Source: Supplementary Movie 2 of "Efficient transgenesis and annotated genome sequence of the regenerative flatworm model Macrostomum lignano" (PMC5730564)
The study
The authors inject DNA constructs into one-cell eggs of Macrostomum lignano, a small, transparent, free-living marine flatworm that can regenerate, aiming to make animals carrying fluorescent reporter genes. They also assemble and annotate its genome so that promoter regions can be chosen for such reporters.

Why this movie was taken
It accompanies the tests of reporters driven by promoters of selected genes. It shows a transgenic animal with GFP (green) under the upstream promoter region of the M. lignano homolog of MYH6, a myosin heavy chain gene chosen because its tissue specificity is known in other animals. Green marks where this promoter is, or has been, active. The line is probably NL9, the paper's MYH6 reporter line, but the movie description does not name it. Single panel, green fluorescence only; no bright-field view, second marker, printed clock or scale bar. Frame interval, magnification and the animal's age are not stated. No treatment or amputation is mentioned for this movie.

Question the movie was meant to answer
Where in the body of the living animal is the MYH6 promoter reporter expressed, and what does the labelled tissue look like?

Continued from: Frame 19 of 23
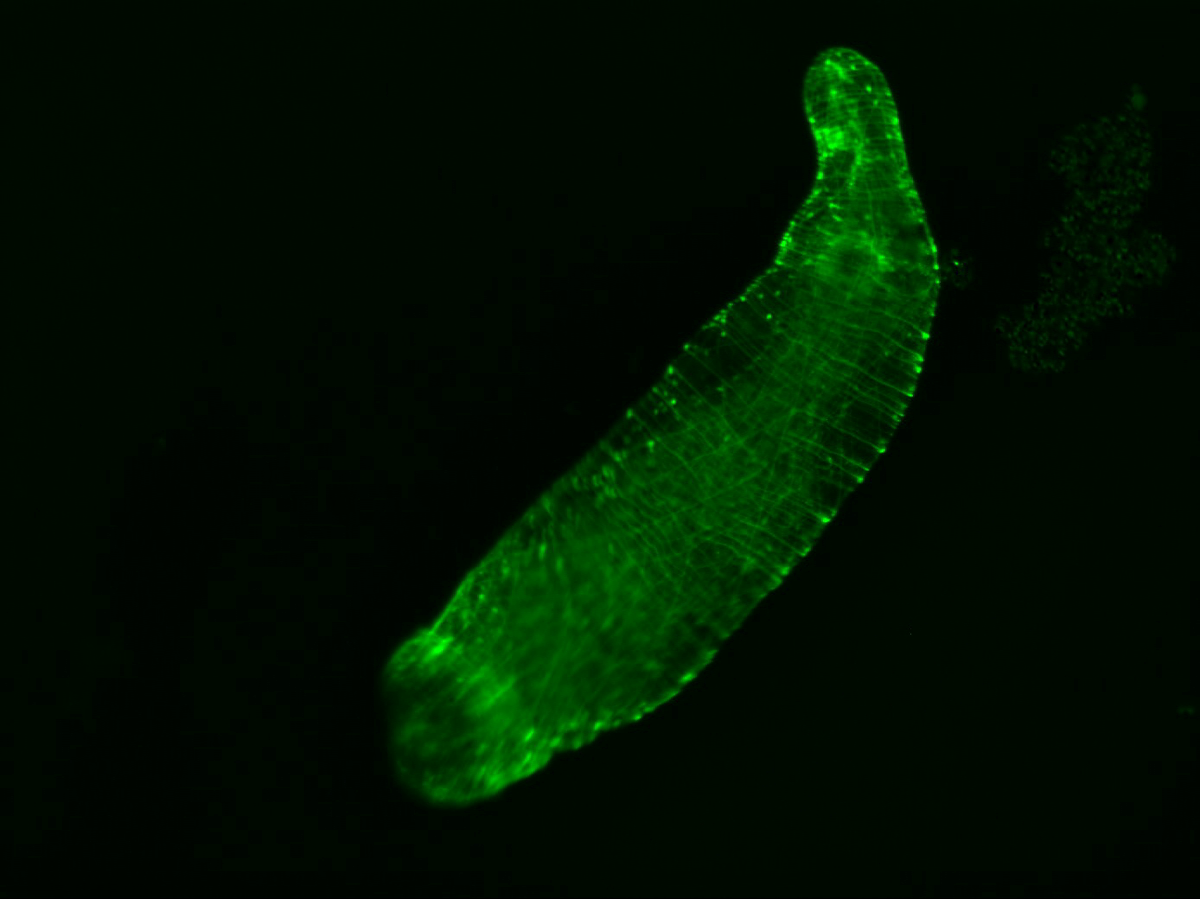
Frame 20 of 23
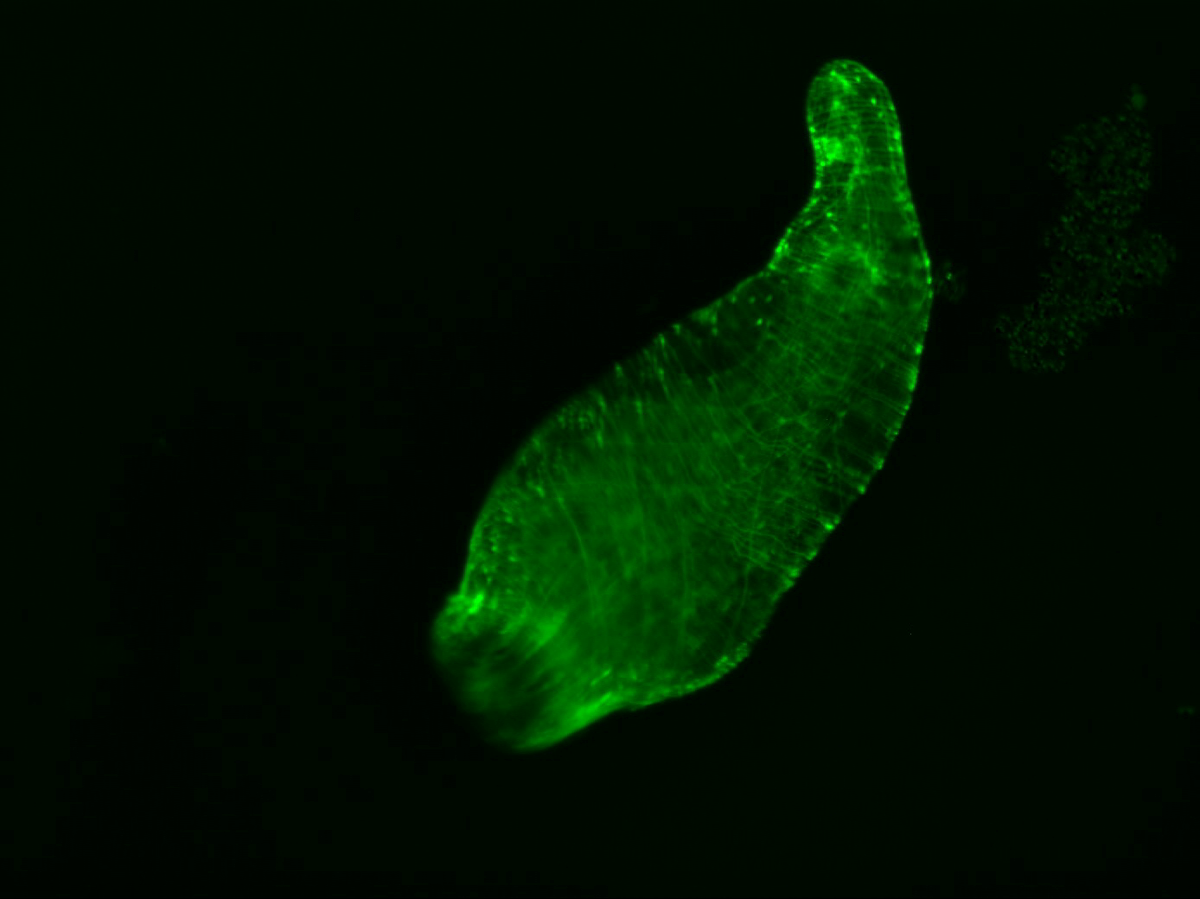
The worm keeps shortening from the rear, and the displaced tissue now swells the trunk. The tail plate is pulled further toward the head while the rear trunk broadens, rounding out on its inner flank and forming a corner on its outer flank, as expected if lengthwise and diagonal fibres contract while circular fibres are stretched around a nearly constant volume. The head tip and mouth region also draw back a little, together, so the front is no longer completely fixed, but the slim neck persists.

In the mid-trunk near the outer flank, fine labelled fibres have become wavy and tangled. Many run crosswise in a trunk that is widening, so they are probably rings bent sideways as the body wall wrinkles over the shortening lengthwise fibres, although some finer ones could be slack. Long, bowed fibres now stand out across the swollen rear trunk. Those lying obliquely are candidates for diagonal muscle; those closer to crosswise may be stretched rings, so they need not be pulling. The tail plate narrows sharply from this bulge and stays streaked lengthwise, consistent with continued motion or tilt, so its dim tip need not lack reporter.

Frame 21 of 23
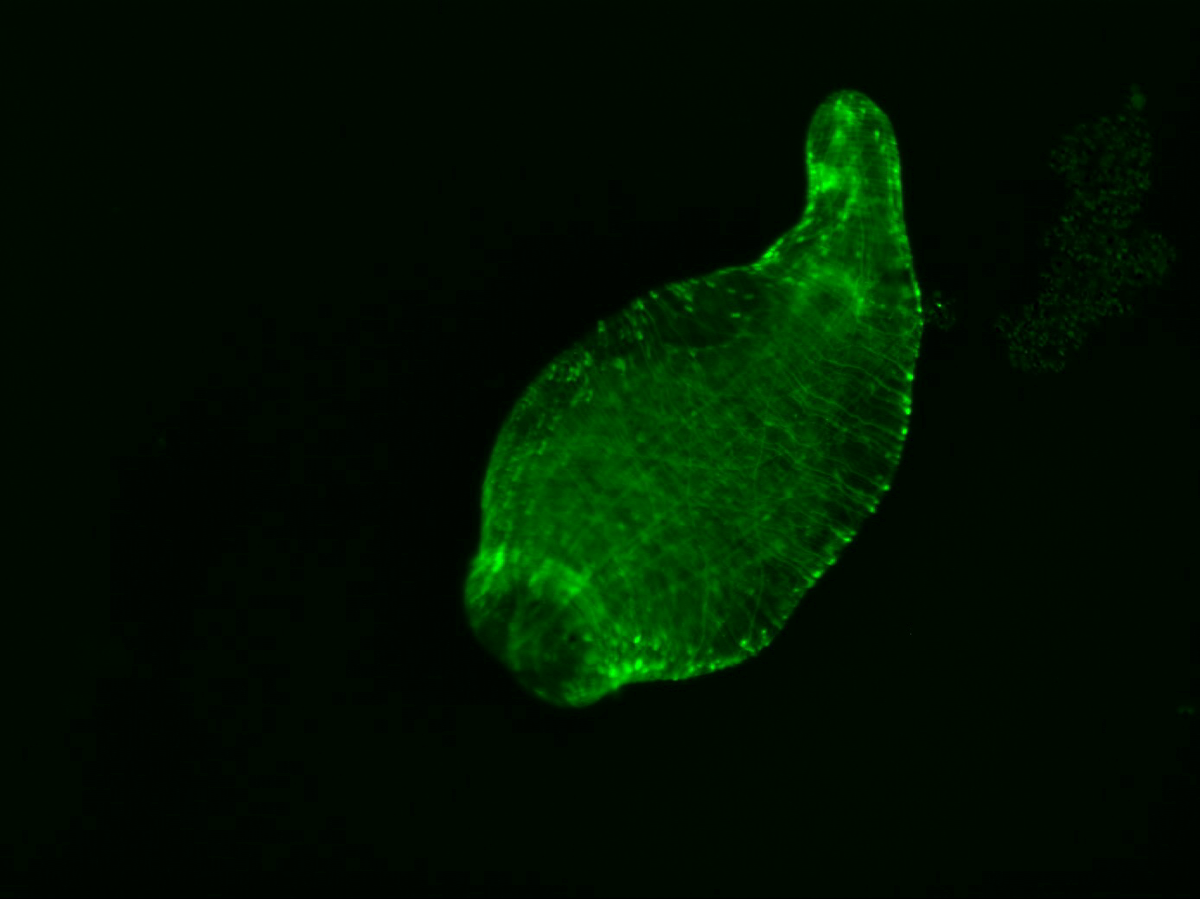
The worm is now contracting toward its middle, so both ends converge on a trunk that becomes almost oval. The head and mouth region move rearward by similar amounts, with little change in the neck between them, while the tail plate is drawn forward. Most shortening is therefore behind the mouth, where lengthwise and probably diagonal fibres pull in and displaced tissue widens the trunk. The neck stays slim, probably because its circular fibres still resist filling, and a steep shoulder forms where it meets the trunk.

Labelled crosswise fibres near the outer flank have become clearly wavy although the trunk is wider, which supports rings being bent sideways by a wrinkling body wall. The tail plate is now a short, blunt cap with bright, crowded fibres at its base. Its returning detail suggests that the retraction is slowing there, and confirms that the plate still carries reporter.

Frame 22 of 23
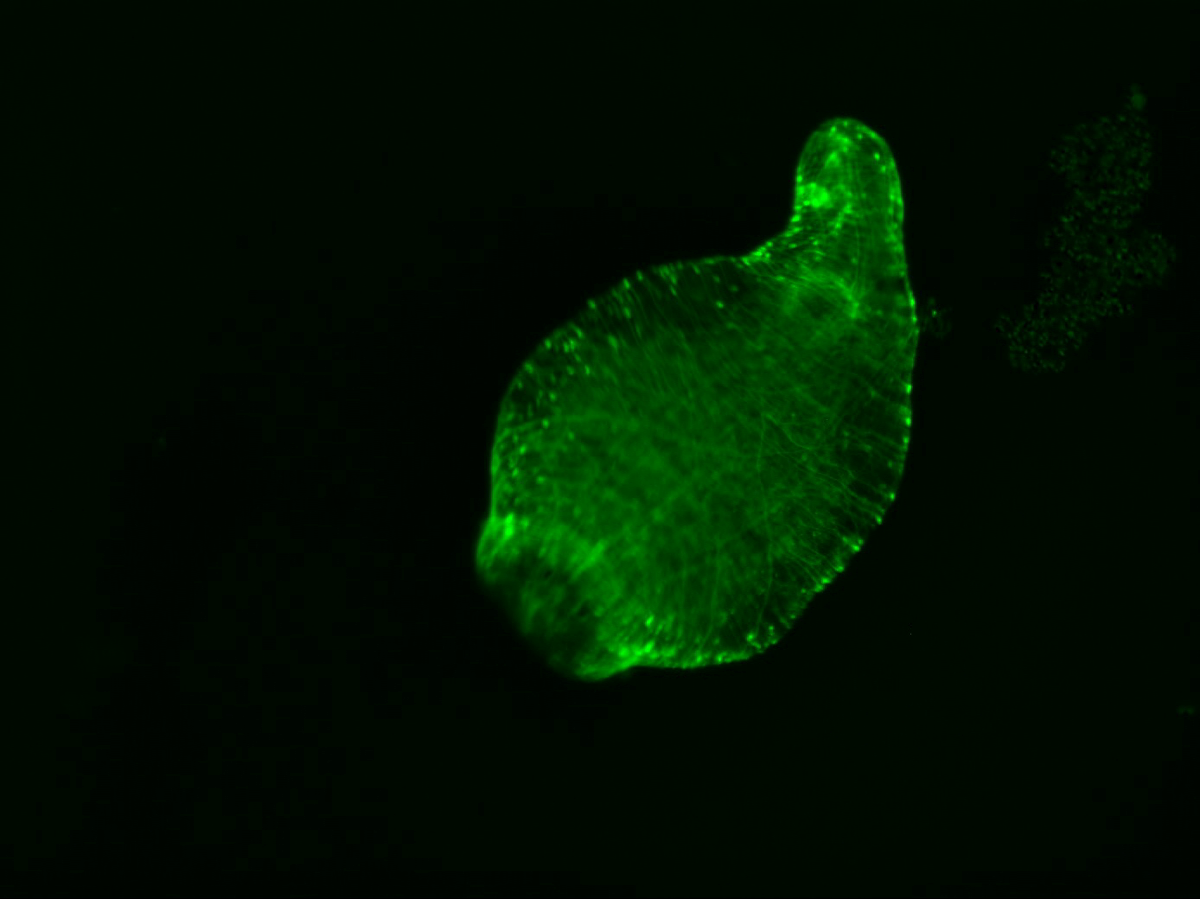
The worm keeps contracting toward its middle, and the shortening now reaches the neck. The head tip draws back much further than the mouth region, so the neck shortens by about a tenth and broadens slightly, as expected if its lengthwise fibres pull while circular ones begin to yield. The tail plate is still being pulled forward, but only about half as far as in the previous step, and the displaced tissue rounds out the trunk, mostly on the inner flank behind the neck.

On that bulging flank, labelled crosswise fibres now run straight and parallel, and their bright points, clustered before, are spread out. These rings are probably being stretched by internal pressure. Near the outer flank many fibres remain bent and gather at small puckers, so the body wall deforms unevenly.

Fibres around the mouth stand out more sharply, probably through a focus shift. The tail plate flattens into a blurred stub with a dim centre; since its retraction has slowed, tilt or defocus probably adds to the blur. The same reporter-positive network simply deforms with the body.

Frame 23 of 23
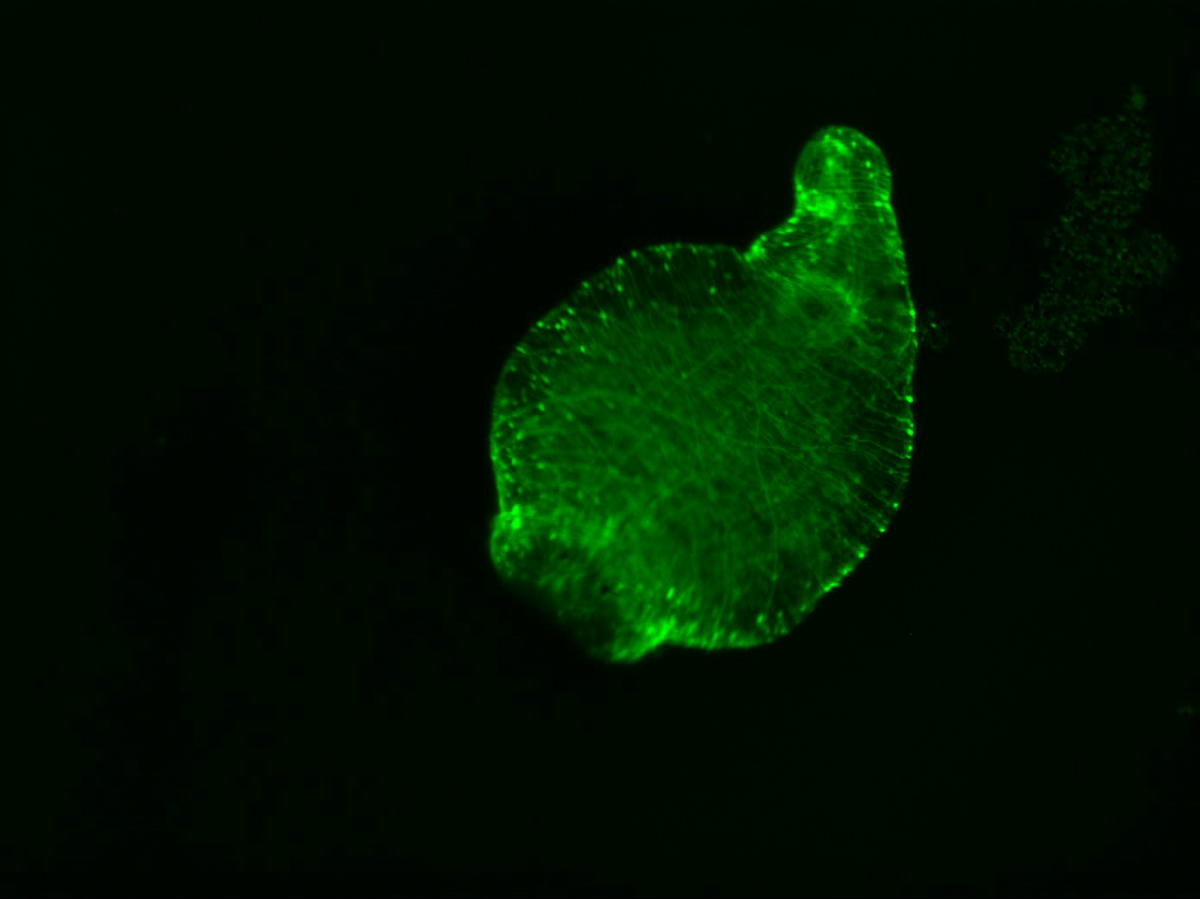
The worm ends the movie in its most compact shape, still contracting, but now mainly from the rear. The head tip draws back only about a third as far as in the previous step and the mouth region holds nearly still, while the tail plate keeps advancing at an undiminished rate, its outer-flank side leading. Displaced tissue rounds the trunk on both flanks, so lengthwise fibres behind the mouth are probably still shortening. Fibres across the trunk are sharper, perhaps because much of it moves more slowly, although focus may contribute. Just behind the head tip a shallow waist appears where labelled crosswise fibres crowd together, probably circular muscle tightening locally or the wall folding as the neck shortens.

The outer flank has smoothed as it fills, yet many of its crosswise fibres stay wavy, so stretch is still uneven. Long fibres sweep obliquely through the trunk, and others ring the mouth. Across the movie, the MYH6-homolog reporter marks a body-wide, muscle-like network of several fibre directions, including the mouth region and tail plate. It deforms with the animal without evidence of changing promoter activity; cell identity would still need a second muscle marker.

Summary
*Macrostomum* moves by pitting circular against lengthwise and diagonal body-wall muscle around soft tissue of nearly constant volume. Squeezing with the circular fibres should lengthen the worm, and pulling with the others should shorten and widen it. The interval is not stated, so times are frame numbers. In frames 1–7 the tail region bent and reshaped while the front stayed nearly still. By frame 10 the trunk slimmed slightly and the tail bend eased. After a quieter period around frame 13, the worm lengthened again, the tail plate thrusting backward by 16, and was longest at 17, about 18% longer than at frame 1. By 18 the trunk had begun to shorten while the neck still stretched. At 19 the rear snapped forward, the trunk swelled through 20 and 21, and the neck joined by 22. At frame 23 the worm is a little over half its greatest length and still contracting from the rear, with a nearly round trunk and a still-narrow neck. The GFP-labelled lattice stretched, crowded and bent with the body, while the summed signal stayed within about 2% of its mean, so promoter activity gives no sign of changing. Which fibres drove each movement is inferred from shape.

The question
The movie answers most of the question clearly. The MYH6-promoter reporter labels a body-wide network: closely spaced crosswise fibres in the trunk, long oblique or lengthwise fibres across them, fibres around the mouth and probably the pharynx, and an irregular mesh in the tail plate. Circular, diagonal and longitudinal fibres are the known body-wall layers of this species (PMC7053086). Frames 1 and 10 show the network best, and 13 the tail mesh; frame 18 shows crosswise rings near the mouth, and 20 and 23 show long oblique fibres and the mouth ring. The pattern and its deformation strongly support muscle. Cell identity is only partly settled, because there is no second marker. The movie also cannot separate gut-wall muscle from out-of-focus fibres or autofluorescence, or show whether every muscle cell is labelled.

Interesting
First, the worm loses over 40% of its length from 17 to 23, yet its projected area falls by only about 3%. A freely rounding worm of constant volume should lose about a quarter, so its thickness probably hardly changes: it may be confined between glass surfaces, or held flat by dorsoventral muscle. The neck also stays narrow while the trunk swells (20–23), through independent circular tension or a stiffer wall. The shapes are clear and the causes uncertain; side views, unconfined worms, calcium imaging in muscle and a muscle relaxant could separate them.

Second, the worm goes from its greatest extension (17) through a small shortening of the trunk (18) to a fast, tail-led retraction (19 onward). It may be an escape response, possibly to the excitation light, or spontaneous movement. The reversal is certain and the trigger unknown; varying light intensity and filming unlabelled worms under dim infrared would test this.

Third, a compact bright patch lies ahead of the mouth, toward the inner flank, in all the frames shown here. It could be dense muscle, clustered muscle cell bodies, reporter in another cell type, or autofluorescence; the brain and eyes also lie in the head, but nothing here marks them. Its persistence is clear and its identity is not; non-transgenic controls, phalloidin staining, MYH6 in situ hybridisation and confocal sections would tell.

